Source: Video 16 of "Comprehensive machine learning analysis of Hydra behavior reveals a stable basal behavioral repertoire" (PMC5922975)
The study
The authors film Hydra, a small freshwater cnidarian polyp with a deformable body column and tentacles, extract motion and shape features from 5 s windows of video, and use supervised classifiers and an unsupervised two-dimensional map (t-SNE embedding) to sort the windows by behavior.

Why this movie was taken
It belongs to a set showing example clips from separate regions of the unsupervised map. The text ties this map to a recording of one polyp (AEP strain) over 3 days and nights, 12 h light/12 h dark, in a coverslip chamber 100 µm thick that keeps movement nearly two-dimensional. The animal is bright on a dark background; no marker or colour code is described. The movie is a grid of 42 panels (7 columns by 6 rows), each a clip the algorithm placed in the same region, all played together. The printed clock runs from 0.0 to 4.8 s over 25 frames, about 0.2 s apart. No scale bar is given; brightness differs between panels.

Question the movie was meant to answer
What do the body column and tentacles do in clips the algorithm grouped together, and do the clips share a recognisable behavior?

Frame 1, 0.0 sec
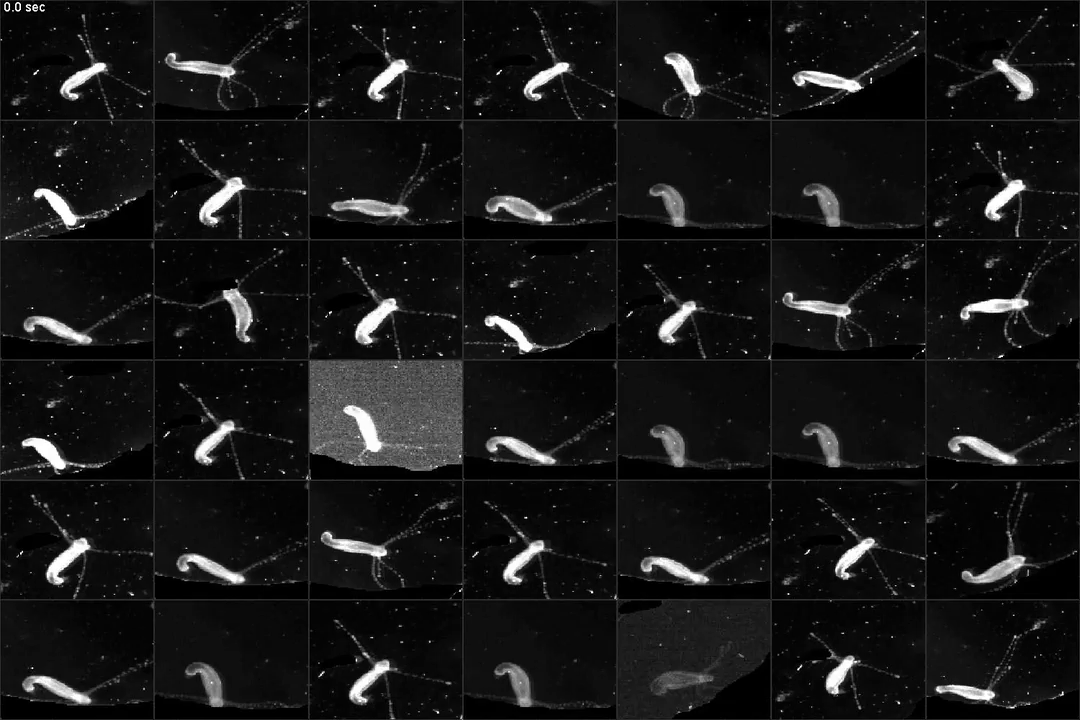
Each panel shows a *Hydra* polyp, in essence a two-layered epithelial tube around a water-filled gut. One end carries the mouth and a ring of tentacles, and the other ends in the foot, or basal disc. From other work, the ectodermal epithelial cells carry muscle processes running along the body and the endodermal cells carry processes running around it. Longitudinal contraction shortens the animal, circular contraction lengthens it against the enclosed fluid, and contraction along one side bends it. Diffuse nerve nets coordinate these actions without a brain. The movie asks whether 5 s episodes grouped by the algorithm share one such motor act.

At the start, the polyps are neither balled up nor fully stretched: the column is a moderately long cylinder, so strong longitudinal contraction is not under way. Tentacles are extended in most panels, thin and beaded, probably because clusters of stinging cells stud them. The end opposite the tentacles, the foot end, is curved or hooked in many panels, which suggests unequal tension between the two sides of the column, or a foot held in place while the body leans. A single frame cannot separate a held posture from a bend in progress. Near-identical poses in several panels probably come from neighbouring moments of the recording, so they are not independent examples.

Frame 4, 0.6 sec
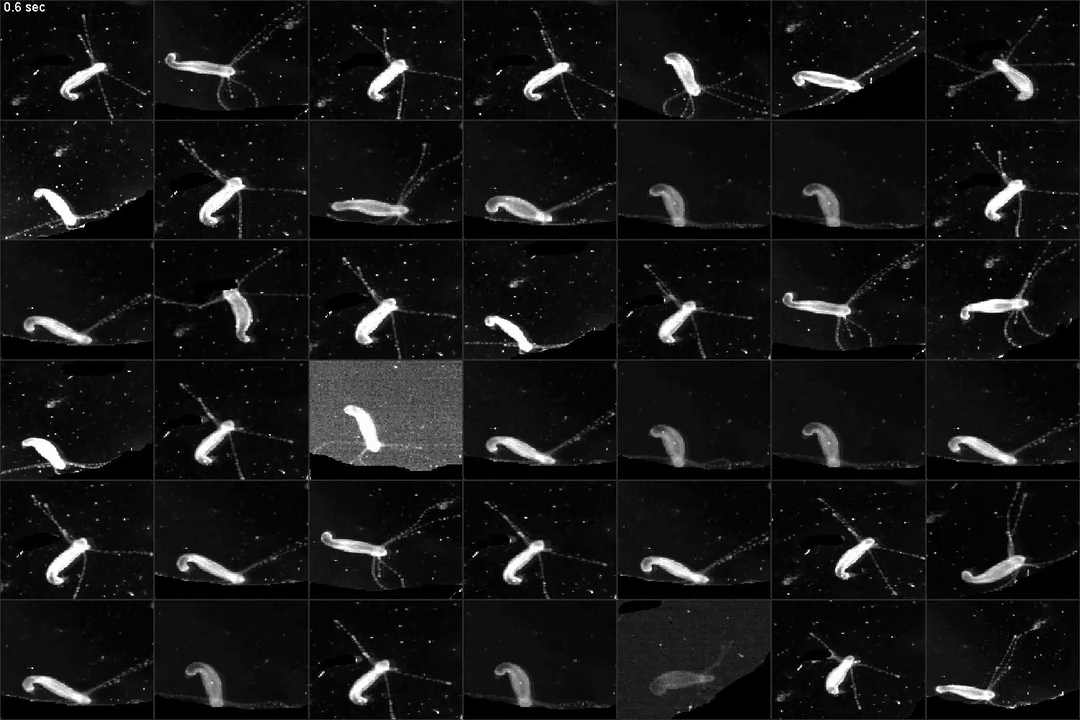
The polyps hold their posture over these 0.6 s. No column visibly shortens, lengthens or changes its bend, and the hooked foot ends keep their curvature, so quick bending or longitudinal contraction is not under way in these clips so far. This favours a held posture over a bend in progress, although a slow bend or elongation, which in *Hydra* can take many seconds, would barely show yet.

The only hint of movement is in the tentacles. In one polyp, a long tentacle trailing from the head lies slightly differently along its middle stretch while its column stays put. The shift is close to the limit of what these small panels resolve, so it could be weak local muscle activity or passive drift in the water. If it is active, it would be confined to the tentacle, without recruiting the body column. The shared feature so far is a quiet column with extended tentacles.

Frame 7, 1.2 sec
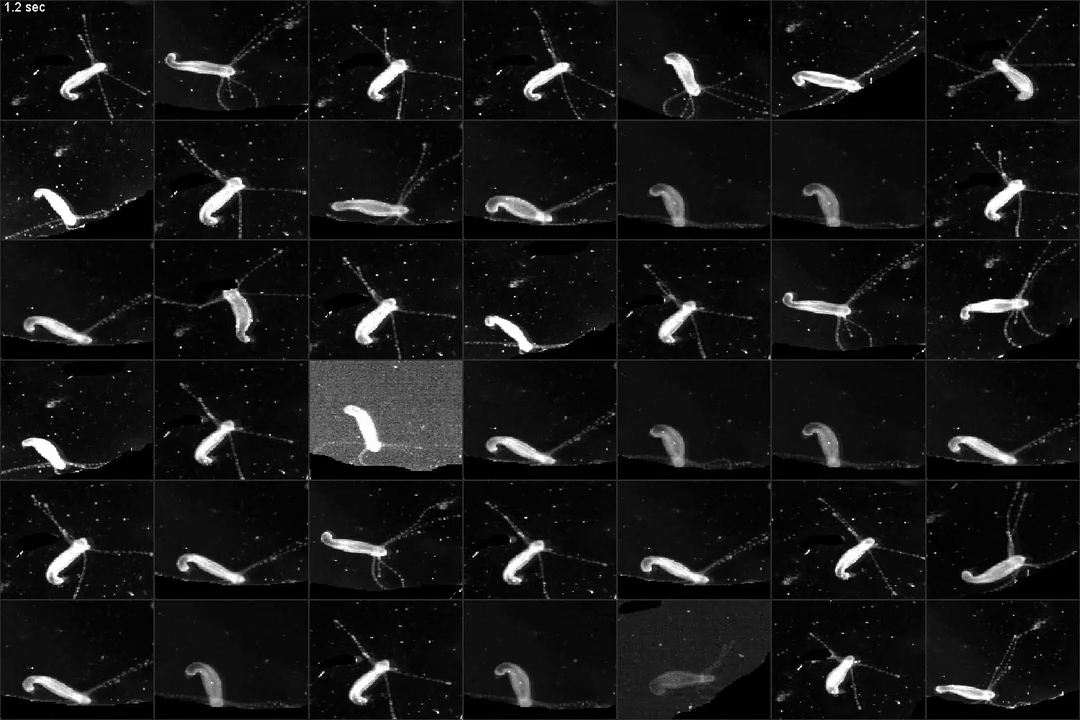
The polyps go on holding still: over another 0.6 s no column measurably shortens, lengthens or bends, and the hooked foot ends keep their curl. In other work, longitudinal contraction mostly follows the firing of *Hydra* motor neurons within 0.4 s [PMC8144215], so 1.2 s without shortening suggests that no panel has caught a contraction burst so far. The bend is therefore probably maintained by low, steady muscle tone together with the elastic mesoglea, the matrix between the two epithelial layers, and perhaps by foot attachment or the confining chamber. These frames cannot separate those causes.

The tentacles stay extended, with no clear pulling in toward the mouth, but they are not all as still as the columns: in a few clips a tentacle creeps slightly sideways, too little to tell muscle from drift. The trailing tentacle noted earlier keeps its course while part of its stretch beyond the head grows steadily brighter. That would fit tissue slowly gathering there, or a second tentacle coming to lie over it; a change in depth is also possible.

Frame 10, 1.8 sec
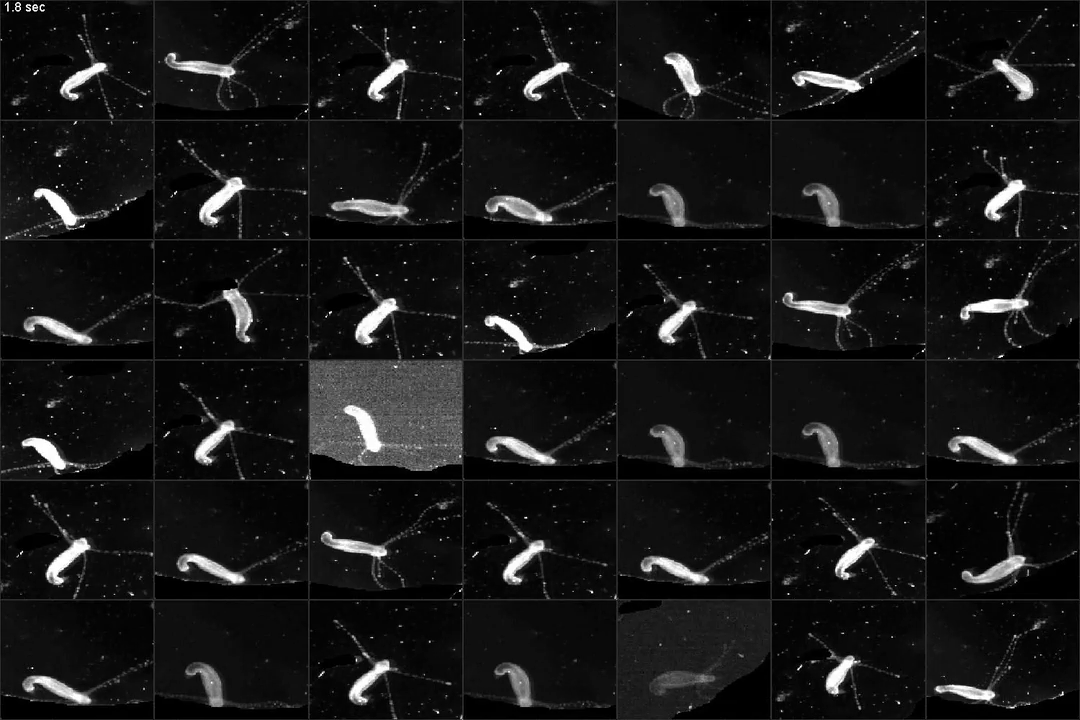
In one clip the polyp pulls in two neighbouring tentacles while its column stays at rest. Between 1.2 and 1.8 s both tips draw back toward the head, starting within the same 0.2 s: the longer tentacle loses about a fifth of its length and the shorter about a quarter, and the longer one bends partway along as it shortens. Shortening along the tentacle's own axis points to contraction of the longitudinal muscle processes in its ectodermal cells, since passive drift would swing a tentacle without shortening it. Two tentacles starting together suggests a shared signal, perhaps from nerve cells at the tentacle bases, though the clip carries no activity signal. Other work describes electrical pulses linked to tentacle contractions, separate from the bursts that shorten the body [PMC8324302]. The tentacles on the other side of this head stay extended and the column keeps its length, so the action is local.

In the clip with the trailing tentacle, the stretch near the head goes on brightening without any change in the column. The remaining columns are still, some long and nearly straight, others shorter and strongly curved. What the clips share so far is a quiet, partly extended column, while tentacles can act on their own.

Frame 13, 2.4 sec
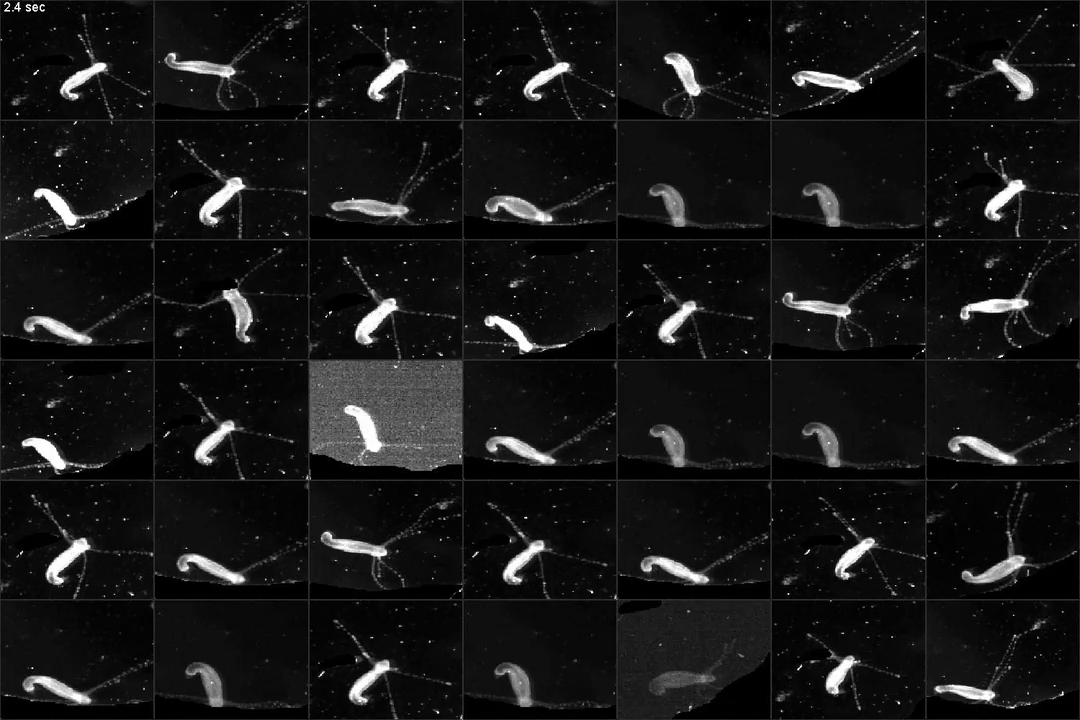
The columns stay at rest through the first half of the clip, keeping their length and bend, so whatever tension the epithelial muscle produces is close to balanced against the mesoglea and gut fluid.

The two tentacles that began to shorten are still drawing in, but more slowly, and they have not re-extended. A fast start followed by a slow approach to a shorter length is what a brief muscle contraction held by continuing tone would give. Their animal's column and its other tentacles still do not follow.

In the clip with the trailing tentacle, the stretch near the head is now clearly brighter and straighter, while the far stretch keeps its course. Its steady, one-way increase makes image noise unlikely; tissue being packed together, or one tentacle moving over another, would explain it. In a few other clips a tentacle swings slowly sideways about its base without shortening, either weak one-sided muscle activity or drift. So far the group looks like a resting column with tentacles that are not fully quiet, though very slow elongation or bending of the body could still go unseen over 2.4 s.

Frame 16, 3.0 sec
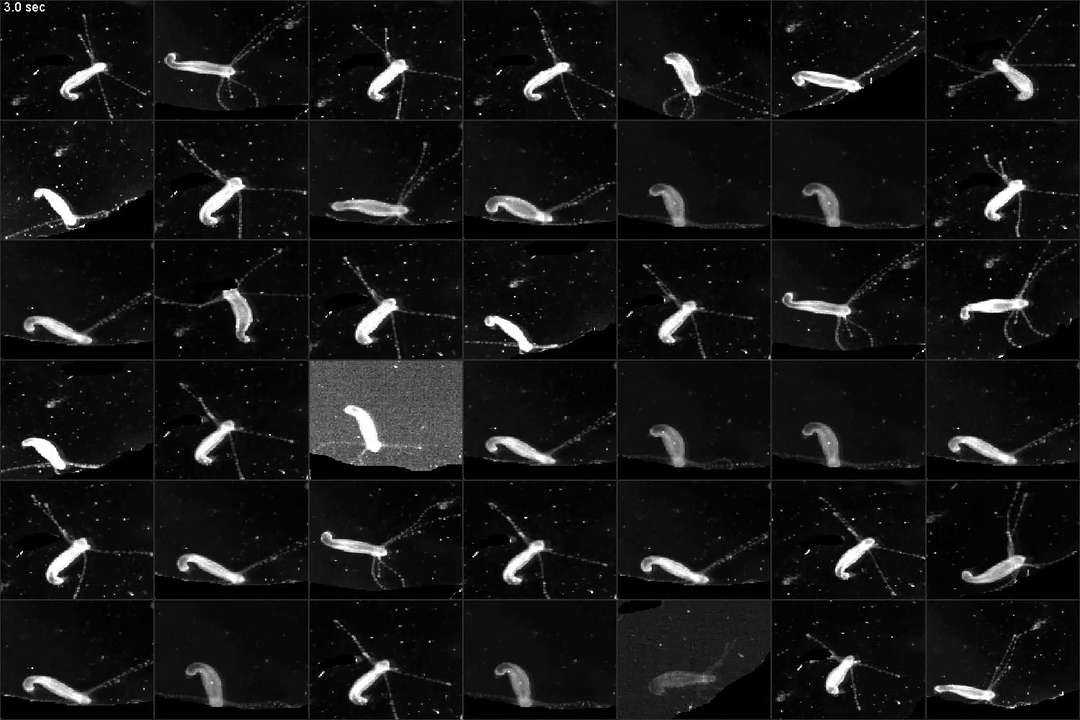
Two more clips now show a tentacle shortening over a resting column. In the clip with the trailing tentacle, the bright stretch beside the head draws back toward the mouth by roughly a seventh of the column's length, nearly all of it between 2.4 and 2.8 s, and then holds. The fainter stretch beyond it dims. A one-way retreat with brightening is hard to explain by image noise. Longitudinal muscle processes in the tentacle's ectodermal cells probably contract, packing the tissue and its stinging-cell clusters closer together; a tentacle sliding behind its neighbour or out of focus could look similar.

In a second clip, with the animal in much the same place but a differently shaped foot end, the trailing tentacle brightens near the head and its bright end begins to draw in by 3.0 s. The tentacle pair that shortened earlier in another clip has nearly stopped moving and stays short.

In all three, the head, column and foot end do not follow, so the contraction is local to the tentacles. The other columns remain still, and the group reads as a resting body that tolerates tentacle activity.

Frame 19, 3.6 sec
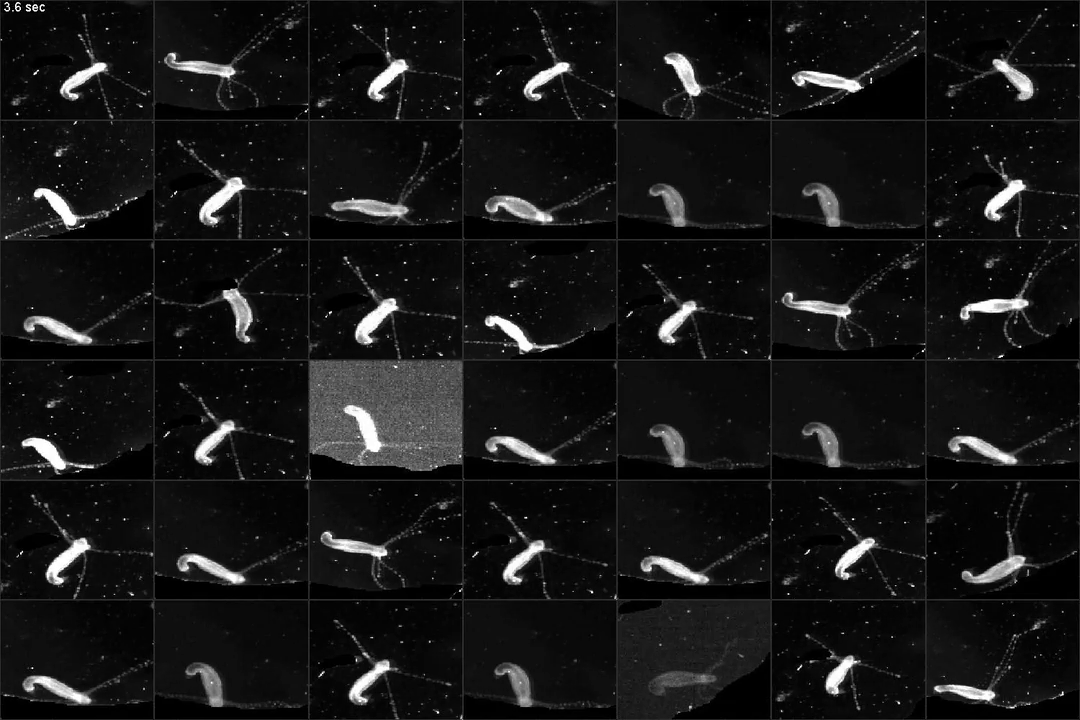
The drawn-in tentacles stay short while the columns still rest. In the clip with the trailing tentacle, the bright stretch beside the head holds its shorter length, and the outer stretch that had dimmed is visible again as a continuous strand along its former course, brighter by 3.6 s. A single tentacle contracting along its whole length would have pulled that outer part inward, so two tentacles probably lie together here: one has shortened and stays contracted, while the longer one is still extended and is only now thickening or coming into focus.

The second clip of this kind repeats the pattern. Its bright tentacle finishes drawing in by about 3.2 s and then holds, and a longer, fainter strand begins to show beyond it by 3.6 s. A similar sequence in two clips makes a chance slide or focus change less likely as the cause.

The earlier tentacle pair also stays short, with no sign of relaxing. No column clearly shortens, lengthens or bends in any panel, and the hooked foot ends hold. Tentacle muscle has therefore been active in three clips without recruiting the body's contraction so far.

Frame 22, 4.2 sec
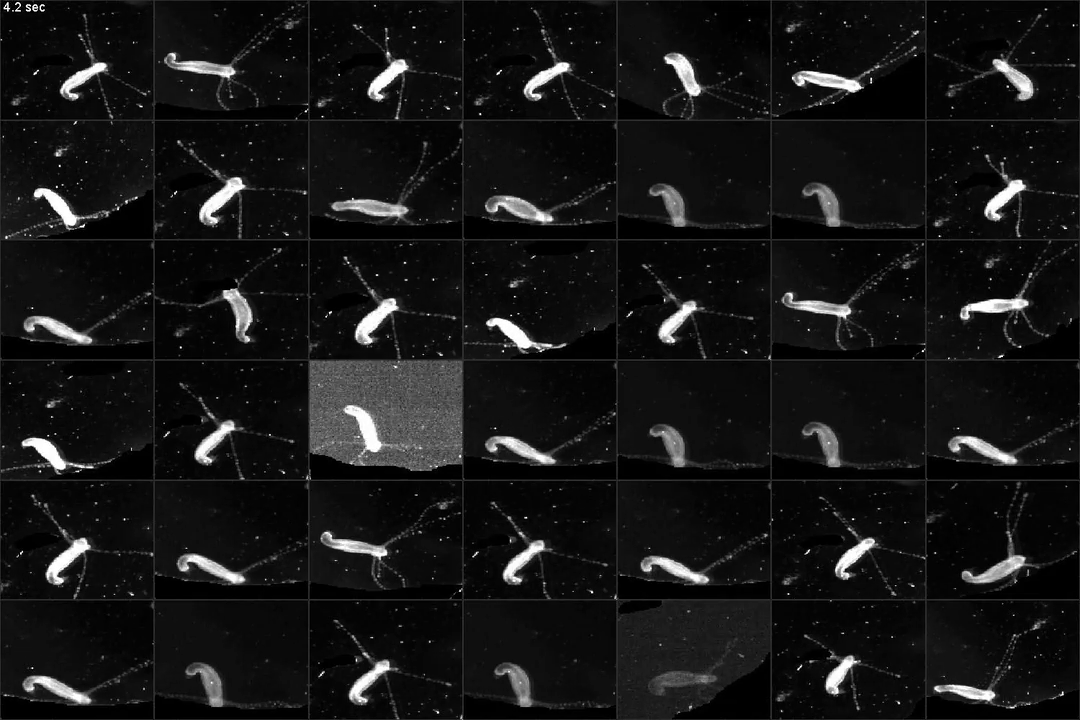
One polyp now starts a longitudinal contraction of its body. In the clip with the trailing tentacles, the column begins to shorten between 3.6 and 3.8 s and by 4.2 s is more than a tenth shorter and about a tenth thicker at mid-length. Shortening with thickening is what longitudinal ectodermal muscle does to a tube holding nearly constant volume, and it rules out a simple tilt. The foot end moves toward the head and its hook opens into a shallower curve.

Its longer tentacle withdraws over the same moments: the outer strand shortens, thickens and brightens, mostly in the first 0.4 s. So the inner tentacle shortened about a second before the body, while the outer tentacle and column contracted nearly together. In other work, some neurons at the tentacle base and neck fire before the rest of the body's motor circuit [PMC8144215], which could give such an order. The tentacle on the opposite side of the head stays extended, so not every part is recruited yet.

In the second clip of this kind, the longer strand brightens too, but the column keeps its length. The other columns remain still, making this one contraction an exception in the group.

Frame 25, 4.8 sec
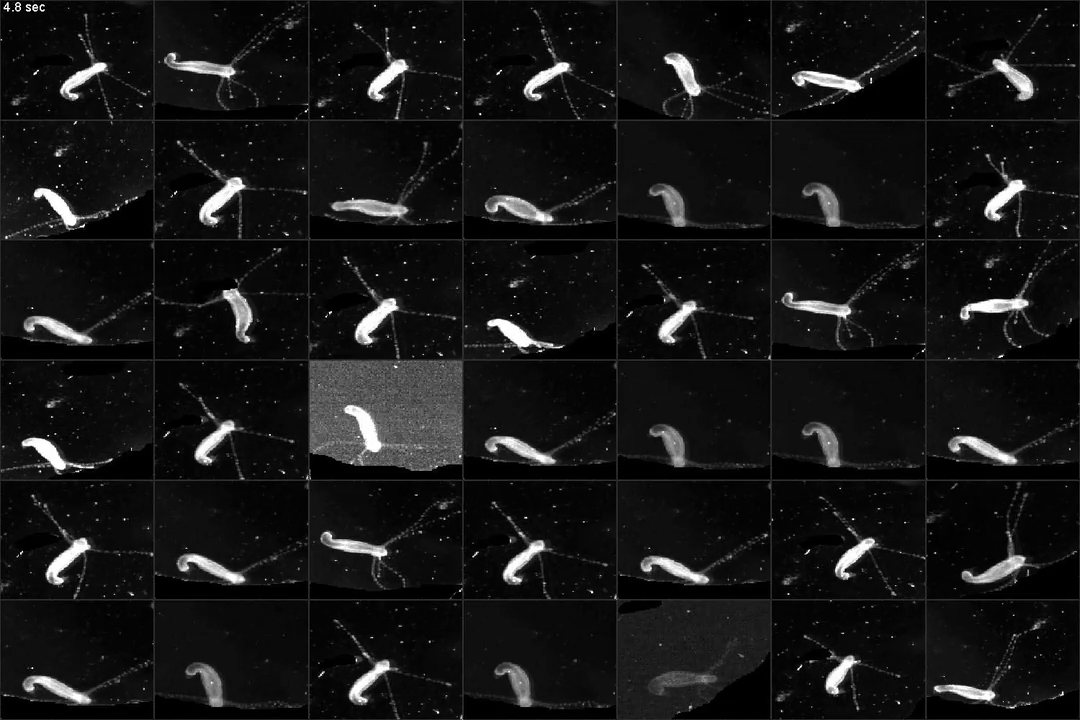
The contracting polyp goes on shortening. By 4.8 s its column is nearly a fifth shorter than at 3.6 s and roughly a quarter thicker, while the foot-end hook has opened further and the column has tilted a few degrees. The body contraction is therefore in progress when the clip ends, and its full depth is not seen. Its two withdrawn tentacles move little more but stay short, thick and bright, as expected if their longitudinal muscle holds tension. The tentacle opposite is still extended and has only shifted its angle.

The second clip with trailing tentacles ends with the longer one thick and bright at its end, and a column that has not changed. Whether a body contraction follows is outside the clip. In the clip where two tentacles shortened together, both remain short over a quiet column.

The other columns end as they began, steady and mostly with curved foot ends, while tentacles in several have swung slightly. The grouped clips therefore share a quiet, partly extended and usually bent column, with tentacles that move or withdraw in some and one body contraction beginning. They cannot show what triggered it, whether nerve-net activity, touch or spontaneous muscle excitation.

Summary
*Hydra* sets its shape by balancing longitudinal and circular epithelial muscle against the mesoglea and gut fluid, under the control of diffuse nerve nets. In nearly every clip that balance held for the full 4.8 s: columns stayed partly extended, kept their length to within about 3% where the outline was clear, and kept their bend and foot-end hook.

The tentacles were less quiet. In one clip two neighbouring tentacles shortened together from about 1.3 s, by roughly a quarter to a third in all, and stayed short. In two other clips one of two overlapping tentacles drew in first (2.4 to 2.8 s in one, about 2.8 to 3.2 s in the other), and the longer one thickened and brightened afterwards. In several more, tentacles only swung slowly. Shortening fits contraction of longitudinal ectodermal muscle; the swings could be weak muscle activity or drift.

One animal then contracted its body. From between 3.6 and 3.8 s its column shortened, by nearly a fifth at 4.8 s, while thickening by about a quarter, and its longer tentacle withdrew at the same time. The contraction was still going on at the end.

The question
The clips share a recognisable posture more than a movement: a partly extended column, usually curved or hooked toward the foot, held nearly still, with extended tentacles that may sway or withdraw. The bend is held, not made, within these 5 s. In the authors' example of bending, the animal turned by about 40° in 5 s at its fastest, whereas columns here turned by less than about 2°, apart from the contracting one. The clips may still be moments within slower bends. One clip contains the start of a body contraction, so the group is not pure.

The movie answers the question partly. A hooked foot end and a steady column also appear in the authors' silent and tentacle-swaying regions, so neither is unique to this group. Tentacle displacement here is about as common as in the swaying clips and commoner than in the silent ones, although the silent clips are dimmer and noisier. Many panels look like near-repeats of the same moments, so 42 clips are not 42 independent examples.

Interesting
1. In the contracting animal one tentacle shortened about a second before the body, and the second tentacle shortened with it (2.4 to 2.8 s, then from 3.6 s). Another clip showed the two tentacle steps without a body contraction by 4.8 s. Local excitation might build at the tentacle bases and sometimes recruit the body: other work found neurons at the tentacle base and neck firing before the rest of the body's motor circuit [PMC8144215]. I am confident of the contraction, and moderately of the order, since the tentacles overlap. Longer recordings with calcium imaging of muscle and neurons could test it.

2. The foot-end hook persists in many quiet polyps, yet it opened as one column contracted. It could reflect steady one-sided muscle tone, foot attachment or chamber confinement. I am confident that it persists, but not of its cause. Relaxing the muscle, detaching the foot and filming in deeper chambers would separate these explanations.

3. Tentacles shortened in three clips, but the column followed in only one. Tentacle and body muscle may therefore be driven separately; other work distinguishes tentacle pulses from body contraction bursts [PMC8324302]. I am moderately confident, because 5 s is short and a body contraction could follow later. Tracking tentacle and column length over hours would show how often one predicts the other.

